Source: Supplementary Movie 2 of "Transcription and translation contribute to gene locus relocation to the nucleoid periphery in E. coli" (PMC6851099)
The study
The authors mark a chosen gene on the E. coli chromosome with a fluorescent DNA-binding protein, switch its transcription on with IPTG, and measure where the gene lies in the cell, using E. coli RNA polymerase or T7 RNA polymerase and with translation intact or blocked.

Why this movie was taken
It is a second example of the condition in Supplementary Movie 1: live E. coli at 24 °C after IPTG induction of lacZ, transcribed by the cell's own RNA polymerase. A tetO array (12 repeats in the movie description; the main text describes 6) lies downstream of lacZ. TetR-eYFP bound to it appears as a fluorescent spot marking the locus. Spots appear yellow-green on a grey image of the cell, probably phase contrast. Single panel. The printed clock (min:sec) runs from 00:00 to 03:31 over 32 frames, about 7 s apart; whether 00:00 is the moment of IPTG addition is not stated. Scale bar 1.5 µm.

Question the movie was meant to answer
Where in the cell is the lacZ locus after induction, and does its position change over time or stay the same?

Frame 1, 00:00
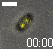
This *E. coli* cell carries its chromosome folded into a nucleoid, with most ribosomes outside the DNA-dense regions. Without inducer, LacI represses *lacZ*. IPTG releases it, the cell's own RNA polymerase transcribes the gene, and ribosomes normally begin translating the mRNA while it is still being made. That coupling gives a possible reason for an active gene to shift: polymerase, nascent RNA and ribosomes form a bulky assembly that might favour the ribosome-rich nucleoid edge. Alternatively, the locus could stay in place, jiggling within the chromosome. TetR-eYFP bound beside *lacZ* reports where the gene is, not how actively it is transcribed.

In this roughly 2 µm cell, the bound reporter forms a strong focus in one half and a weaker one in the other, about 0.6 µm apart. They are probably two replicated, separating copies of the locus, although the weaker focus could be noise or unbound TetR-eYFP, which gives a faint haze through the cell. Both lie inside the cell body, away from the extreme poles and on the long axis. A flat projection cannot exclude a position near the upper or lower membrane, and the nucleoid is unlabelled, so its edge must be inferred. One frame cannot show whether induction has moved the gene.

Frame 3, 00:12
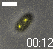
The two *lacZ* copies are probably jostling within the nucleoid, and the copy nearer a pole has drifted outward. Its TetR-eYFP focus takes two steps of roughly 0.15 µm, one in each 6 s interval, mostly along the cell toward its pole and slightly sideways, ending about 0.1 µm off the long axis. The cell itself hardly shifts, so this is movement within the cell. The other copy stays near the long axis with less net movement, so the gap between them widens from about 0.6 to nearly 0.9 µm.

Steps this size over seconds fit the confined, subdiffusive motion of other *E. coli* loci, and are faster than typical chromosome segregation. A pull toward the periphery by transcription remains possible, but three frames cannot separate it from a random excursion.

The weaker focus persists and sharpens, making noise unlikely and strengthening the two-copy reading. Its brightening probably reflects movement into the focal plane, and says nothing about transcription rate.

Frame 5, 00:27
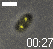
The outward excursion of the pole-side *lacZ* copy has reversed, which fits a locus wandering within its chromosomal neighbourhood better than one steadily drawn to the envelope. Its TetR-eYFP focus moves a little over 0.1 µm in each interval, both sideways and back toward midcell, and crosses the long axis to end slightly on the other side. The other copy hardly moves at first, then goes about 0.2 µm, mostly toward its own pole, so the gap dips to about 0.8 µm and recovers to nearly 0.9 µm. The earlier widening was therefore probably a fluctuation more than progressive segregation.

The two copies do not move in parallel, so drift of the whole cell cannot explain this. Thermal and ATP-dependent agitation of an elastic, crowded nucleoid probably does: surrounding DNA tends to pull each locus back. Transient attachment to the periphery remains possible. Both foci now look elongated, perhaps from motion during exposure or noise, which is not evidence of another replication.

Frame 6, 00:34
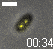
Now the other *lacZ* copy makes the large move: after its step toward its own pole, it swings back nearly 0.3 µm, inward along the cell and across the long axis, the biggest single step so far. The pole-side copy shifts less than 0.1 µm, ending on the long axis. The gap between the TetR-eYFP foci therefore falls from nearly 0.9 to about 0.65 µm, close to where it began, while the cell body stays nearly in place.

This return supports reading the earlier widening as a fluctuation, not sustained segregation. Either copy can make a large excursion, probably because each is stirred by local forces and held back by its own stretch of chromosome. Neither now lies at a visible side wall, so there is no sign of lasting capture at the envelope, though depth remains unseen.

The mobile copy's focus is dimmer, probably from motion or defocus. The other is compact again, so its earlier elongation was transient.

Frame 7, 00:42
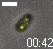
The *lacZ* copies spring apart again, almost entirely because the copy that swung inward returns more than 0.2 µm, mostly toward its own pole. The pole-side copy moves only about 0.1 µm, mainly across the cell's width, and remains near the long axis. The gap between their TetR-eYFP foci is back to about 0.9 µm, the upper end of the range seen so far, while the cell outline barely moves.

Repeated widening and narrowing between roughly 0.65 and 0.9 µm suggests that each locus explores a limited territory, probably because neighbouring DNA pulls it back after each kick. Steady segregation or a lasting pull to the envelope would not give such reversals. This does not exclude a shift that occurred before filming, or different average positions with and without IPTG.

The outer-moving copy's focus is now smaller and fainter, probably through motion out of focus or bleaching; a change in TetR-eYFP binding is possible. A faint patch beside it toward the side wall is too weak to call another locus.

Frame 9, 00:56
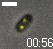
The mobile *lacZ* copy has swung inward again, repeating its earlier excursion, which strengthens the picture of a locus wandering within a limited territory and being pulled back by neighbouring DNA. It stays almost still from 00:42 to 00:49, then moves about 0.2 µm by 00:56, mostly toward midcell and partly toward one side wall. The pole-side copy shifts only about 0.1 µm and returns, so the gap holds near 0.9 µm, then falls to about 0.7 µm, back within the range already seen. A pause followed by a jump probably reflects random local forces in the nucleoid; at this sampling it does not show attachment and release.

Neither copy reaches the visible envelope. The mobile copy's TetR-eYFP focus brightened at 00:49, while the other dimmed and then recovered, so bleaching alone cannot explain the earlier fading; motion through focus or noise is likelier. The faint side-wall patch did not persist, so there is no support for a third locus.

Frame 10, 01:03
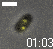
Both *lacZ* copies now shift mainly across the cell's width, in the same direction, so the gap between their TetR-eYFP foci stays near 0.7 µm. The pole-side copy moves about 0.2 µm off the long axis, ending somewhat more than halfway to one side wall, its farthest sideways position so far. The other moves only about 0.1 µm, and for it the same shift leads back toward the long axis, undoing part of its last sideways step.

The cell outline barely moves, so ordinary cell drift does not explain this. The two copies may have been carried together by a local rearrangement of the nucleoid, or their independent wandering may simply have coincided; a small offset between the fluorescence and cell images could also contribute. The step is no larger than earlier ones that reversed, so it is not yet evidence of a pull toward the envelope.

The inner copy's focus is broad and patchy, probably from defocus, motion during exposure or noise, which makes its position less certain.

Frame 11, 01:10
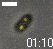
The pole-side *lacZ* copy gives up its sideways excursion: its TetR-eYFP focus moves about 0.2 µm, almost entirely across the cell's width, back to near the long axis. Going more than halfway to the side wall therefore did not lead to capture there. This fits a locus that local agitation displaces and the surrounding chromosome probably pulls back, although a very brief contact with the envelope above or below would be invisible here.

The other copy moves about 0.15 µm, mainly along the cell toward its own pole, so the gap reopens from about 0.7 to nearly 0.9 µm, within its usual range. Its focus is compact again, though still dim; since it was broad and patchy before, part of that step may be centring error.

Crosswise, both copies return the way they came, the pole-side one by about 0.2 µm and the other by less than 0.1 µm, while the cell stays nearly still. Their shared shift at 01:03 was thus short-lived: a brief local rearrangement, a small offset between the two images in that one frame, or coincidence, rather than lasting coupling.

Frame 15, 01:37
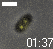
Both *lacZ* copies wander toward midcell in small steps, then only one goes on. Over about 20 s the pole-side copy drifts nearly 0.15 µm inward along the cell, and with a little help from the dimmer copy this narrows the gap between the TetR-eYFP foci from nearly 0.9 to 0.7 µm. At 01:37 the pole-side copy moves back out by about 0.1 µm while the dimmer copy steps about as far inward, so the gap holds at the lower end of its usual range. Several steps in one direction can look like transport, but a random walk also produces such runs, and the range has not shifted. Neighbouring DNA probably still limits the excursions.

The pole-side copy thus ends almost where it began. It also moves about 0.1 µm toward one side wall at 01:29 and is back near the long axis by 01:37, another outward step without lasting capture. Neither copy sits at a visible wall, though depth is still hidden.

Both foci are fainter at 01:37 than at 01:10, and the dimmer one is ragged, so its centre is uncertain. Defocus, noise or bleaching could cause this, so it says nothing about transcription.

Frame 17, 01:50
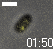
The pole-side *lacZ* copy makes another sideways excursion, which fits a locus still wandering within its territory, though this outward step has not yet reversed. Its TetR-eYFP focus shifts a little over 0.1 µm by 01:43 and slightly less by 01:50, ending about 0.15 µm off its starting line and roughly halfway from the long axis to one side wall. It came about this far at 01:03 and returned, so two steps the same way do not show a pull toward the envelope. The small drift of the cell is too slight, and in the wrong direction, to explain the shift.

The gap between copies opens from about 0.7 to 0.85 µm, then falls to roughly 0.8, within the usual range. The last value is loose because the other copy has broken into dim patches, probably from defocus or noise. The pole-side focus brightens sharply at 01:43 and then fades, so bleaching alone cannot explain its dimness at 01:37; movement through the focal plane is likelier.

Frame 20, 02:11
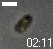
The pole-side *lacZ* copy lingers off the long axis instead of returning promptly as it did at 01:10. Its TetR-eYFP focus hardly moves by 01:57, then goes about 0.15 µm, mostly toward its pole, by 02:03 and partly back by 02:11. Throughout it remains half to two-thirds of the way to the same side wall, without visibly reaching it. A sideways pause of about 20 s could be brief constraint from an active transcription-translation assembly or contact with ribosome-rich cytoplasm, but a subdiffusing locus in a crowded nucleoid can also linger by chance.

The other copy stays near the long axis, and the gap remains about 0.8 µm, within its usual range, so segregation shows no clear progress.

The pole-side focus is bright and compact at 01:57, then stretched and dimmer; by 02:11 both copies are granular and barely above the unbound TetR-eYFP haze. Fluorescence summed over the cell has fallen to roughly 40% of its starting level, too much for defocus alone, so bleaching has probably accumulated. The sudden spreading of this focus is more likely motion or defocus, and these last positions are uncertain.

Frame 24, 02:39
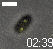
The lingering pole-side *lacZ* copy has turned restless, making the closest approaches to the envelope so far without staying there. Its TetR-eYFP focus moves about 0.15 µm toward its pole and side wall by 02:18, swings back about 0.25 µm at 02:25, then jumps nearly 0.3 µm outward at 02:32. Both outward moves bring it to roughly 0.1 µm from the visible cell edge. By 02:39 it has retreated almost to where it was at 02:11.

The peripheral zone is therefore accessible to this copy. Repeated visits to the same side could reflect a weak preference, perhaps from contact of a transcription-translation assembly with ribosome-rich cytoplasm, or brief tethering. Rapid returns argue against stable attachment and fit wandering in an elastic nucleoid.

The other copy stays nearer the long axis, and the gap dips to about 0.65 µm at 02:25 before returning to nearly 0.9 µm, so segregation is still not evident. Both foci are clearer by 02:39, so bleaching alone did not cause the dimness at 02:11.

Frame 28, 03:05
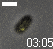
The pole-side *lacZ* copy stays on the side-wall side, so the earlier suggestion of only brief visits needs softening. Its TetR-eYFP focus drifts outward by 02:52 to roughly 0.1 to 0.15 µm from the visible edge, then moves back by about 0.1 µm or less per interval, remaining well off the long axis through 03:05. The stay since 02:32 now matches the one from 01:50 to 02:18. Beneath the jitter lies a slower trend: this copy averaged about 0.05 µm off the axis in the first minute, about 0.15 in the second, and about 0.3 since, always toward the same wall. Weak tethering, or contact between a transcription-translation assembly and ribosome-rich cytoplasm, could favour this zone. Slow relaxation of crowded DNA could do the same, and the focus still jiggles rather than locking in place.

The other copy steps about 0.15 µm, mostly sideways, by 02:46, then returns close to the long axis by 02:59, as if its neighbouring chromosome pulls it back. It shows no sideways trend, so a slipping image overlay does not explain its partner's drift. The gap stays about 0.8 to 0.9 µm until 02:59.

By 03:05 that copy has faded into the haze, so the gap cannot be measured reliably. Defocus, noise or bleaching could hide it; the locus itself need not have moved or merged.

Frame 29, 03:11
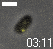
The pole-side *lacZ* copy moves outward again, which extends its stay on the side-wall side and makes a weak preference for this zone somewhat more plausible. Its TetR-eYFP focus shifts about 0.15 µm, mostly across the cell's width and slightly toward its pole, ending roughly 0.1 to 0.15 µm from the visible edge, about as close as at 02:32. The cell outline barely moves, so the locus has shifted within the cell. Contact between a transcription-translation assembly and the ribosome-rich periphery could favour such returns, but a slowly relaxing nucleoid could produce them by chance, and one copy without an uninduced comparison cannot decide. The step itself shows the locus is still mobile.

This focus is now compact and brighter, probably because it lies better in focus. The other copy remains unresolved: a faint patch about 0.8 µm away is where it would be expected, but is too close to the haze to measure.

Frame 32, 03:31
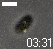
The pole-side *lacZ* copy ends the movie at the visible cell edge, its most peripheral position yet. Its TetR-eYFP focus first slips inward by just under 0.1 µm at 03:18, then takes two outward steps of about 0.1 µm and overlaps the edge by 03:31, about 0.5 µm off the long axis. The cell image shifts slightly the same way, by too little to account for the last step. At this resolution, overlap cannot distinguish membrane contact from a position just beneath it.

The other copy reappears as a dim focus near the long axis, so its earlier disappearance was not loss of the locus. The gap is about 0.8 to 0.9 µm, showing no sustained segregation.

Over three and a half minutes both copies stay mobile, but one drifts gradually, through many reversals, from the axis to one side wall. Transcription-translation assemblies favouring the ribosome-rich periphery could explain this. Slow chromosomal wandering could too: a locus tracked in 3D in other *E. coli* cells explored its whole radial range within minutes (PMC11538341). Deciding needs many cells, with and without IPTG.

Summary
IPTG frees *lacZ* from LacI, so the cell's RNA polymerase can transcribe it while ribosomes translate the emerging mRNA. The locus itself is a stretch of an elastic, crowded nucleoid, so agitation moves it and neighbouring DNA probably pulls it back. Bound TetR-eYFP shows two foci, probably replicated copies. Both jump by about 0.1 to 0.3 µm between frames, and most jumps reverse within seconds. The gap fluctuates between about 0.6 and 0.9 µm throughout, without sustained segregation. Beneath this jitter the pole-side copy drifts toward one side wall: its average distance from the long axis is about 0.05 µm in the first minute, 0.15 in the second and 0.35 in the last. It comes within about 0.1 µm of the edge at 02:18 and 02:32, retreats by 02:39, and overlaps the visible edge at 03:31, about 0.5 µm off-axis. The other copy shows no such drift and remains near the long axis, though it is too dim to place well around 03:05 to 03:11. Fluorescence summed over the cell falls to roughly 40% by 02:11, so bleaching probably contributes, with focus and noise adding frame-to-frame changes.

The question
Partly answered. Position changes over time: the pole-side copy lies near the long axis at 00:00, 00:42 and 01:10, is displaced by 01:50, and reaches the visible edge at 03:31. The retreat at 02:39 shows that the approach was uneven. The other copy stays mostly near the axis, so induced *lacZ* is not uniformly peripheral here. In the companion movie of the same condition one locus likewise goes from near mid-width to one side wall in about two and a half minutes, then stays on that side for some four minutes until it fades. That agreement is suggestive, but it is a second chosen example, not a control. The drift is compatible with transcription-coupled relocation, but also with slow chromosomal wandering, since another *E. coli* locus covers its radial range within minutes (PMC11538341). Unknown induction time, hidden depth, an unlabelled nucleoid, no transcription readout and no uninduced cell prevent a choice. This movie also cannot show whether the edge position would last.

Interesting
First, two copies in one cell take different radial positions. They could differ in transcriptional bursting, or simply wander independently; the other copy could also lie near the upper or lower membrane, where a flat image places it on the axis. I am confident of the difference in projection, not the cause; imaging nascent *lacZ* RNA at each locus in 3D, with and without IPTG, would test it.

Second, the pole-side copy combines fast, reversing jitter with a slow outward drift, which describes its path better than one sudden switch. This could be a growing bias toward the periphery through translating ribosomes, transient tethering, or chance. Coupled membrane insertion of nascent protein is thought to hold the nucleoid near the membrane (PMC12009437), but LacZ itself is cytoplasmic. Confidence in the drift is high, in its cause low; comparing many cells, with translation blocked and with LacI repression, would help.

Third, the pole-side focus carries only about 1.3 times the other's signal in the first minute but about four times in the last, because the other copy fades faster. Equal bleaching or a constant extra sister locus cannot explain a changing ratio; the other copy moving out of focus, or losing bound TetR, could. Confidence is moderate; 3D intensity measurements would separate these.

